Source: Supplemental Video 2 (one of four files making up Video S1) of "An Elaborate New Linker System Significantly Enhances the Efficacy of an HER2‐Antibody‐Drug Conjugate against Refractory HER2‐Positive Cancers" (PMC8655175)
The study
The authors build conjugates (LCB-ADCs) joining the anti-HER2 antibody trastuzumab to the tubulin inhibitor MMAF through a new cleavable linker, and compare them with the approved conjugate T-DM1 (trastuzumab joined to the microtubule inhibitor DM1) in cultured cells and mouse tumour models.

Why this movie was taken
It belongs to the live-imaging set of JIMT-1 human breast carcinoma cells, described as low in HER2. The legend for the set lists T-DM1, LCB-ADC2 or LCB-ADC3 at 0.25 µg/ml for 72 h; with four files, one may be an untreated control. Which condition this file shows is not stated and is unsure. Single greyscale panel, transmitted light (looks like phase contrast), no fluorescent marker. Small corner text is not legible enough to give the treatment or a clock. Frame interval and scale are not known; many frames are repeats (about 415 distinct of 2073).

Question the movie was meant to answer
How do the shape, division and survival of JIMT-1 cells behave over time under this condition?

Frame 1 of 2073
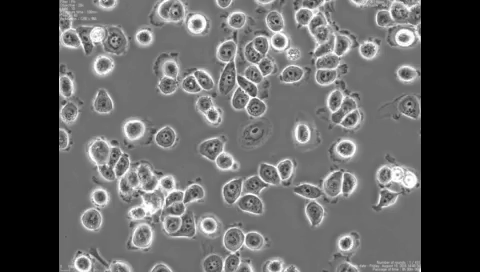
These are JIMT-1 cells, human HER2-amplified breast carcinoma cells that respond poorly to trastuzumab; the study classes them as HER2-low. As adherent epithelial cells they spread on the dish, grip it through adhesions, join into islands and divide, rounding up in mitosis while microtubules build the spindle. The conjugates exploit that dependence. In other work, trastuzumab binds HER2, the cell internalises the complex, and lysosomes release MMAF or DM1, which blocks microtubule assembly, arrests cells in mitosis and often kills them or lets them slip out undivided. Low surface HER2 should limit the dose each cell takes in. Which conjugate is present here, if any, is unknown.

At the start the population is sparse and mostly intact. Many cells have smooth nuclei with dark nucleoli, so they are in interphase, and they sit in pairs and small islands with tight shared borders. One very flat, thin cell has spread far more than its neighbours. Many others are round and phase-bright, some with a thin skirt of lamella still on the substrate; these could be in mitosis or incompletely spread after plating, and one frame cannot separate the two. A few very bright or granular bodies are probably dying cells, a small baseline of death.

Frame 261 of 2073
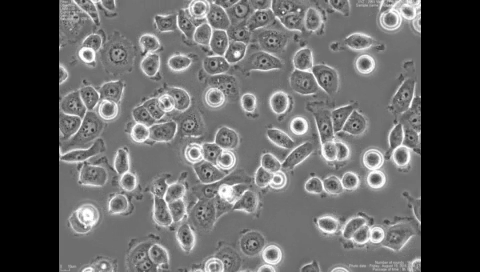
The population has attached more firmly and is still dividing, so microtubules are evidently still doing their job in many cells. Most of the rounded cells from the start flatten early into angular cells with clear nuclei, so many were probably still spreading after plating. The cells then crawl with ruffled lamellae, and islands break up and re-form. One cell near the upper left corner barely moves and spreads wide without dividing.

Completed divisions are visible. One lone cell at left rounds up fully between three and four hours by the movie's clock and splits about 40 minutes later into two small, bright, round daughters, which stay round for more than an hour. That sets this culture's own timing for mitosis. By the end of the interval, more single, smooth, round cells stand above the layer, including some within islands. They look mitotic rather than dying. This could be a cluster of normal divisions or the first delay from a tubulin inhibitor; how long each stays round would separate the two. Granular, collapsed bodies remain few, so there is no clear wave of death yet, and the treatment cannot be inferred.

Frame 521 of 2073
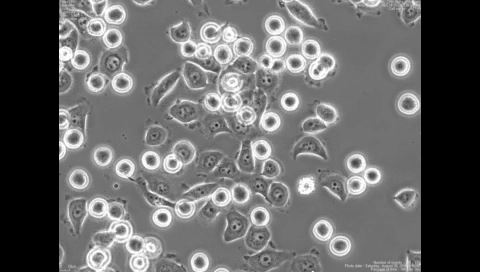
The cells are now entering mitosis faster than they leave it. Smooth, round, bright cells rise from under 20 to about 40 in the field, rivalling the flat ones, while islands thin out. The isolated round cell at the right edge was a flat cell with a clear nucleolus until about 12.5 h by the movie's clock; it then became a smooth sphere within about 20 minutes and has stayed so, unsplit, for more than five hours. Rapid rounding from a healthy spread state, then persistence far beyond the roughly 40 minutes seen in the early division here, favours mitotic arrest: with microtubules impaired, chromosomes attach poorly and the spindle checkpoint probably holds the cell in mitosis. Chromosomes are not resolved, so loss of adhesion could contribute.

That makes an untreated control less likely, though it does not tell T-DM1 from an LCB-ADC. Some mitoses still finish: near 14 h one round cell at left becomes briefly lumpy, splits in two, and both daughters flatten within about two hours. Late in the interval another gives at least three small round bodies, so some exits may be abnormal.

Flat cells keep clear nucleoli, and some still crawl, one with a broad crescent front, so interphase cells remain viable. Death is still limited: of a full-sized round pair at right that stays undivided for at least three hours, one cell abruptly becomes a bright, blebbed body, probably apoptosis out of arrest, while its partner stays smooth.

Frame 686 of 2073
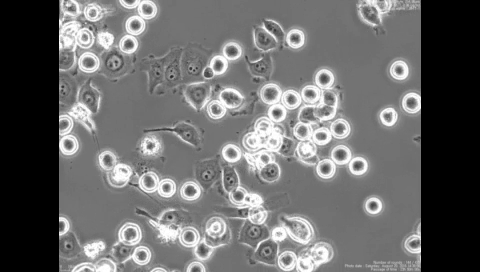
Mitotic arrest is persisting, and some cells are now starting to die. The isolated round cells at the right edge stay smooth, round and undivided throughout; the upper one has now been round for about 11 hours by the movie's clock, whereas an early division in this culture took about 40 minutes from full rounding to splitting. This strengthens the case for a spindle kept from completing by impaired microtubules.

Death rises midway: a central knot of round cells turns bright and knobbly, and scattered granular, blebbed bodies appear where there had been about one. This looks like apoptosis, probably following long arrest in at least some cells, though most round cells remain intact.

A few cells are instead flattened, with lumpy interiors, which could mean slippage out of mitosis; the nuclei are too unclear to be sure. Interphase cells still keep clear nucleoli and crawl, some drawing out long thin tails. Weakened microtubules may slow rear release, but ordinary migration can do this too. The conjugate remains unidentified.

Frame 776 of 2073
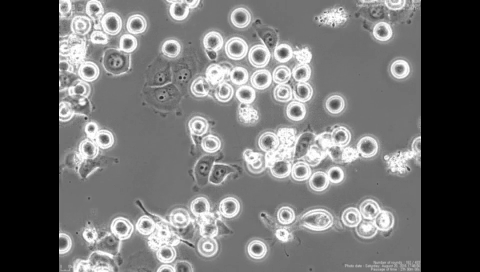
Mitotic entry still outpaces exit, and more of the arrested cells are now dying. Smooth round cells reach their highest number so far, close to 50 in the field, over these three hours. The round cell at the upper right edge stays smooth and undivided throughout, bringing its rounding to about 14 hours. The flat pair below centre-right disappears as round cells become more common, so the interphase pool is probably being drained as its cells reach mitosis. No cell clearly completes division into spreading daughters. Round cells shift and cluster, consistent with their weak grip.

In the second half, several separate cells become coarse, granular, blebbed bodies, and part of the central cluster collapses into bright debris. This looks like apoptosis spreading cell by cell after varied times in arrest, though smooth round cells still greatly outnumber the dead.

The three flat cells at upper left draw into a tight, spread island with clear nucleoli, so interphase cells can still adhere and move. Toxicity therefore appears linked mainly to mitosis; the drug remains unidentified.

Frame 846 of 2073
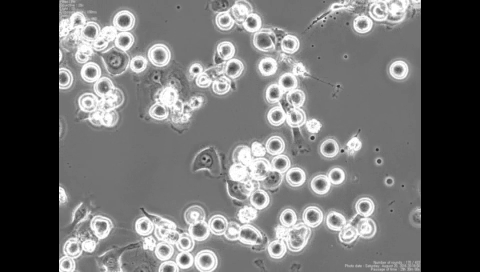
Most cells still appear held in mitosis, while a minority move past arrest into breakdown. The isolated round cell at the right edge stays smooth and undivided, bringing its rounding to nearly 17 hours, and no round cell clearly splits into spreading daughters. Beside the three-cell island, though, a knobbly body resolves late into a few small, smooth round bodies, either dying fragments or the products of an abnormal division.

Two granular bodies, at upper right and right, first spread ragged processes and dark vesicles, then shrink to a streak or leave the view. This is probably late apoptotic fragmentation, though failed re-spreading after mitotic slippage is possible. The spindle-shaped cell at lower right shortens and joins a clump of bright, irregular cells, so its fate is lost. The central cells pile up into brighter bodies, which partly reflects cells lifting out of focus.

Interphase cells remain motile: the central flat pair keeps ruffling and clear nucleoli, then separates, one partner reaching the clump. Loose round cells drift onto the three-cell island, hiding part of it. Actin-driven crawling thus outlasts successful division, as expected with a microtubule poison.

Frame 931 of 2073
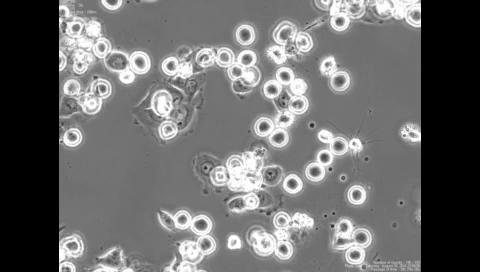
Prolonged mitotic arrest is now giving way to death in more cells, while at least one probably ends in late division. The isolated round cell near the right edge, smooth for about 17 hours, most likely collapses early in this interval: a blebbed, granular body replaces it within about half an hour, and another round cell later drifts in beside it. Long quiescence followed by abrupt blebbing fits apoptosis after arrest; in other cells the survival protein MCL-1 is lost progressively during mitotic arrest [PMC9984497], though no death marker is available here.

Deaths are asynchronous: in the right-centre group, one rounded cell distorts before turning granular and another brightens late, while immediate neighbours stay smooth. A shrunken body at right remains tethered by radiating fibres, probably retraction fibres.

At the upper-left island, two of the small round bodies left by the knobbly cell stay smooth for over an hour, then flatten one after the other, at about 30.5 to 31.5 h, into neighbouring cells with nuclei and a shared border. Their small size and common origin suggest daughters of a late division rather than separate slippage. Flat cells also appear beside the rounded left-hand cluster; they may have slipped out of mitosis, or were simply hidden beneath it.

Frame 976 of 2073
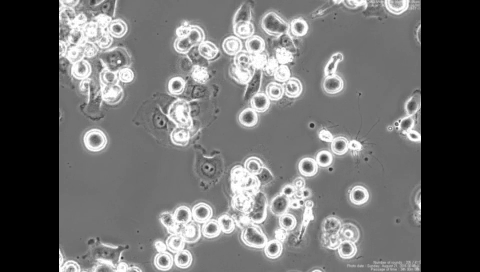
The surviving interphase cells are reorganising the culture while most neighbours stay held in rounding. Over roughly an hour and a half, a flat cell emerges from among the right-centre round cells, stretches into a long spindle with a trailing tail, then shortens as it slides under the upper cluster. Round cells around it shift and regroup, probably carried along because mitotic rounding leaves them weakly anchored. This supports the idea that some flat cells were hidden beneath the piles rather than newly slipped from mitosis.

Several well-separated round cells at right stay smooth and undivided. Others leave arrest: below and right of the central pile, a smooth round cell becomes knobbly within about 20 minutes, then resolves over the next half hour into several small bodies, some round and dark-centred. That could be apoptotic fragmentation, or blebbing during an abnormal division into more than two parts, which microtubule poisons can cause. In the lower-right group, two of four cells turn mottled and lose their bright, smooth outline more gradually. That could be death or failed exit from mitosis, since no nuclei are clear. The flat cell left of the pile keeps two nucleoli and a ruffling edge. I see no daughters spread.

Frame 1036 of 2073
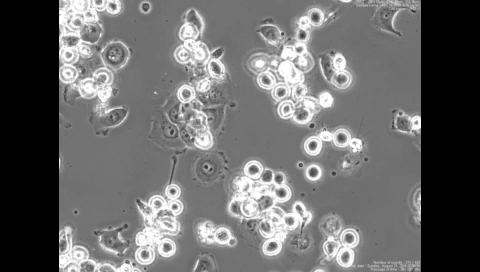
Arrested cells now meet different ends, some by death and some by splitting. The isolated round cell at right stays smooth at first, then within about 20 minutes becomes coarsely blebbed. It drifts to the neighbouring round cells and finally fades into a pale, granular remnant. Abrupt blebbing fits apoptosis; the later loss of phase brightness probably means the membrane has failed and contents have leaked out (secondary necrosis), though no viability dye shows this. A similar pale body appears beside the lower central pile. In the lower-right group, one mottled cell remains pale without re-spreading, which favours death over mitotic exit.

Elsewhere round cells divide. By the upper cluster one is replaced within about 20 minutes by two smaller smooth round cells. At the lower-left cluster another distorts and looks granular, then leaves two small, smooth, dark-centred cells. Three small bodies from the knobbly cell beside the central pile stay smooth for an hour, and two then begin to darken and flatten, which dead fragments would not do. Blebbing alone therefore does not prove death here. Cytokinesis after long arrest is probably faulty, with uneven chromosome shares, though chromosomes are not visible.

The four round cells below the upper cluster regroup while mostly staying smooth. Interphase cells keep crawling: one with a crescent-shaped edge enters at upper right, and shifting round cells expose nuclei in the central island.

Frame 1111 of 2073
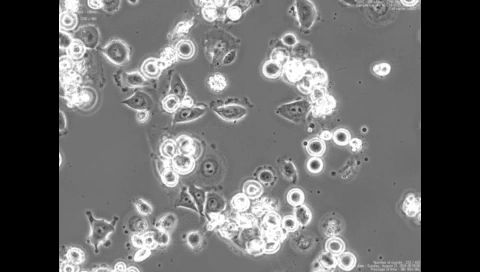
The flat cells of the central island are letting go of one another while most round cells remain undivided. Sharp shared borders persist through the first half, then the sheet breaks into separate spindle and angular cells with clear nucleoli and ruffled edges. Actin-driven motility evidently still works and now overcomes cell-cell adhesion. Round cells gather where the island's lower part lay, so some flat members may have entered mitosis or be hidden beneath.

Some late divisions now yield spreading daughters. Below the island, the two small round cells left by the distorted cell at the lower-left cluster flatten within about 20 minutes into neighbouring cells with nuclei. Beside the lower central pile, two of the three small bodies from the knobbly cell also flatten, early in the interval, into small cells with nuclei that persist to its end. Since the second set came from one cell giving more than two bodies, it was probably a multipolar division. In other breast cancer cells microtubule poisons induce multipolar spindles, and such progeny are mostly inviable [PMC10602348].

Three round cells at right stay smooth, whereas one at the right edge abruptly becomes a blebbed cluster, probably apoptotic. The nearby pale remnant shrinks to a granular streak, supporting death. Arrest outcomes are therefore mixed.

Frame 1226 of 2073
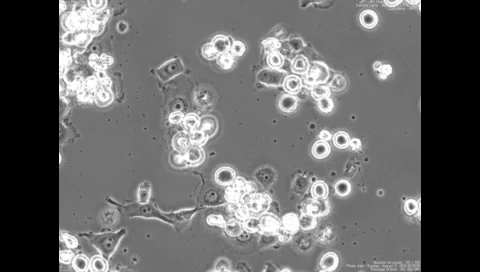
Interphase cells are still feeding the arrested pool, and two can now be followed into it. At upper right, a broad flat cell with a clear nucleus rounds up early, then stays smooth and undivided for the rest of the interval, over three hours if the file spans 72 h. Beside the central round cluster, a flat cell with a prominent nucleolus is later replaced in the same place by a large smooth round cell. Rounding from a healthy spread state fits mitotic entry followed by checkpoint arrest better than general loss of adhesion.

A third flat cell, at upper left, rounds too, and a granular body soon occupies its place. If it is the same cell, it died within about two hours, far sooner than the pair at right, which stays smooth throughout.

A pale, granular body, probably a dead cell, appears above the central cluster, and those at lower right never re-spread. Flat cells keep crawling, one carrying an attached bright body, others stretching into a thin chain. I see no clear division.

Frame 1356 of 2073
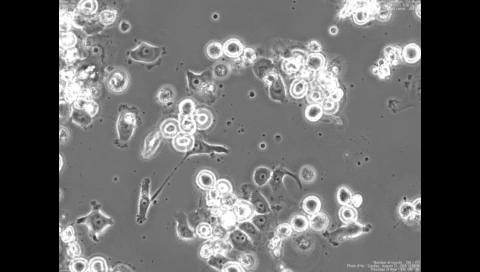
Interphase cells are still crawling and spreading while most arrested cells stay rounded, so the culture is splitting further into motile, arrested and dead cells. At lower left, a chained cell draws out a very long, straight process; later a nucleated body lies at the rounded cluster above, tethered by a thread to a spindle cell. Actin-driven protrusion is evidently intact; poor rear release, perhaps from weakened microtubules, could explain the thread. Near the central pile, a flat cell grows a tail, spreads again, then forms a curved edge, while its neighbour merely compacts around a clear nucleolus without rounding up.

More flat cells with nucleoli line the pile as it shrinks and loosens. Exposure of hidden cells is likelier than wholesale mitotic slippage, though some slippage is possible. At lower right, one round cell stays smooth while its mottled neighbour gradually pales, and another pale granular body appears nearby, probably dead with leaky membranes. I see no clear division.

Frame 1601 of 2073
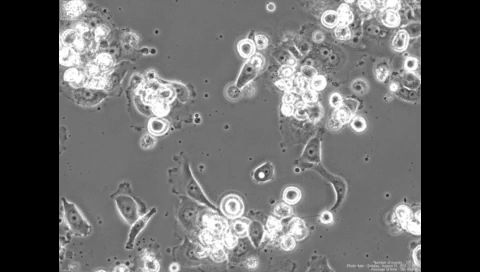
Motile interphase cells are now gathering arrested and dying cells into compact aggregates over about eight and a half hours. The smooth round cells at left drift to the upper-left island, then end as a tight clump on spread cells that probably carry it. The long thread at lower left is gone early and its spindle cell shortens, then re-extends, so rear release is slow rather than blocked.

One flat cell at left rounds up while keeping a ruffled edge, then re-spreads as a single cell within about half an hour. That is far shorter than the arrests timed here, so brief contraction during crawling is likelier than slippage out of mitosis. A broad flat cell below the upper pile shows several dark spots, possibly multiple nuclei after slippage. Near the centre, a small flat cell keeps a bright inclusion, either a vacuole or an engulfed apoptotic fragment.

Arrest still ends in death: the lower-right row stays mostly smooth, then late on partly turns knobbly, while pale granular bodies never re-spread. I see no clear division.

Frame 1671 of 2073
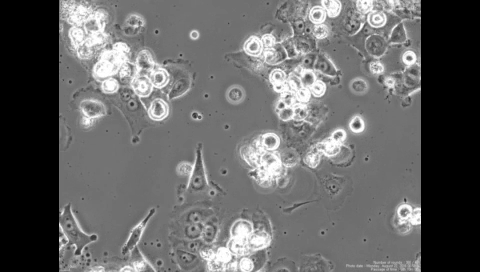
Motile interphase cells keep reshaping the culture around the arrested cells, and nothing suggests that division is recovering. Over roughly two and a half hours, the right half of the lower pile pulls away as one aggregate and settles over the small cell with the bright inclusion. A faint, thin arc beside it suggests that a very flat cell is carrying it. The inclusion is still there when the small cell is briefly exposed, so it is stable, though a vacuole and an engulfed body both remain possible.

The curved tailed cell spreads into a broad lamella while its tail stays pinned, so protrusion outpaces rear release. Left of centre, a spindle cell draws up into a compact, bright-edged form, then re-extends within about half an hour, a second brief contraction by a crawling cell rather than a mitotic arrest.

Flat cells with several nuclei emerge beside the lower pile, but unclear borders prevent calling them multinucleated. The isolated round cell at right stays undivided, and two pale granular remnants stay put without re-spreading, as expected of dead cells.

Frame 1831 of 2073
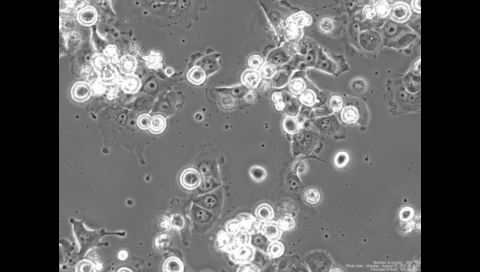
Interphase cells still supply the arrested pool and transport many of its members. If the file spans 72 h, this interval is about five and a half hours. In the lower island, a flat cell first thickens at its edge, then within about an hour a large, smooth round cell stands in its place, most likely newly in mitosis, while its neighbours keep sharp borders and nucleoli.

At right, a flat cell with round cells attached to it crawls to the central island and fans out there, direct support for carriage.

Below the upper-left cluster, a round cell elongates, appears round again, then lies as an unequal pair. This could be failed or faulty cytokinesis, or simply a second cell arriving; no daughters spread.

Below the central cluster, several nucleus-like spots persist within one broad cell outline, strengthening the case for multinucleation after slippage, although nucleoli could mimic it. Near the upper-left cluster, one body becomes strongly blebbed, probably apoptotic. The isolated round cell at right drifts but stays undivided.

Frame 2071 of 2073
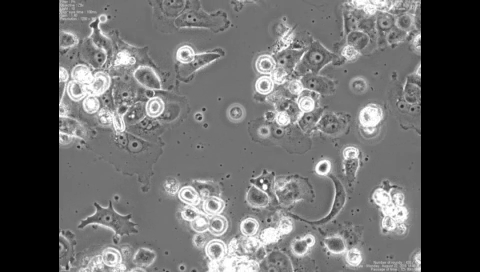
By the end, some cells seem to escape mitotic arrest without dividing properly. Over roughly eight hours, the unequal pair below the upper-left cluster buckles and flattens. A spread cell then lies there with many small, pale compartments, probably micronuclei formed around scattered chromosomes after slippage, though vacuoles are possible. Beside it, two nuclei with clear nucleoli stay side by side throughout in one very broad cell without a visible border, probably binucleate after failed cytokinesis. Near the centre, the small cell with the bright inclusion, compact since the aggregate uncovered it about 11 hours before, elongates and spreads again as one cell with inclusions. It was a small, mottled body for much of that time, so injury or contraction fits better than mitotic arrest and slippage.

Interphase cells are meanwhile still entering arrest: the lower island's bordered flat cells give way to a group of smooth round cells, some perhaps carried in. Others keep crawling, and one leaves behind a pale granular body that never re-spreads, probably dead. With arrest, death and slippage side by side, a microtubule poison fits best, but the movie cannot identify the conjugate.

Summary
JIMT-1 cells adhere, crawl on actin-driven lamellae and need dynamic microtubules to divide. The movie's own clock runs from 0 to 72 h. By about 9 h (frame 261) most cells had spread, and some had divided within about 40 minutes of rounding. By 18 h (frame 521) cells entered mitosis faster than they left it; smooth round cells rose from about 10 to nearly 50 in the field at 27 h (frame 776), then fell to about 10 by 47 h, partly because piled cells hide one another. Probably the spindle checkpoint held them because their microtubules were impaired. One cell went from flat to round at 12.5 h and blebbed 17 h later. Death rose from about 22 to 24 h. Between about 29 and 36 h some round cells instead split, often after blebbing, into two or more small cells, several of which re-spread with nuclei. By 36 h (frame 1036) some dead bodies had faded to pale remnants. Flat cells kept crawling, feeding the rounded pool and gathering its cells into aggregates. Between 56 and 72 h, spread cells regained ground; some looked multinucleate, others were probably interphase survivors.

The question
The movie answers partly. Shape shifts from spread islands (frame 1) to mostly round cells (frame 776), then to a mixture of rounded aggregates and large flat cells (frame 2071). Normal division largely fails: the last ordinary-looking one with spreading daughters is near 14 h, and later splits (about frames 833 to 1077) are few and probably abnormal. Survival is mixed: cells die one by one, but many remain intact at 72 h. An untreated control is unlikely: two of the three companion films grow toward confluence with no more than about 10 round cells at once, while the third resembles this one. If the two growing films are the control and T-DM1, this one shows an LCB-ADC, but the films are unlabelled and were made on different dates, so that is a guess. Potency and HER2 dependence stay unanswered. There is no DNA or death marker, and crowding and drift prevent reliable counts of fates.

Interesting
First, exit from arrest takes several forms. Some round cells give two or more small cells that re-spread (frames 957 to 1061); large flat cells with two or more nuclei appear late (frame 2071). In other work, microtubule poisons induce multipolar spindles whose progeny are mostly inviable [PMC10602348], and T-DM1 raised giant multinucleated cells in JIMT-1 tumours [PMC3219209]. Confidence is moderate, since chromosomes are unseen. Track H2B-labelled cells with a FUCCI reporter, then replate survivors in drug-free medium.

Second, neighbouring rounded cells have very different fates: some bleb within hours while others stay smooth for 17 h. The variation is clear; its cause is not. It could reflect HER2 level, conjugate uptake, time of mitotic entry or MCL-1 loss. Measure HER2 and labelled conjugate per cell, follow cyclin B1 and caspase reporters, and add an MCL-1 inhibitor.

Third, motile cells carry rounded ones and draw out long tails (frames 1356 and 2071). Carriage is well supported; slow rear release from weakened microtubules is a guess. It might move dying cells, or drug, between sites. Image tubulin and paxillin with labelled conjugate, and compare with untreated cells.

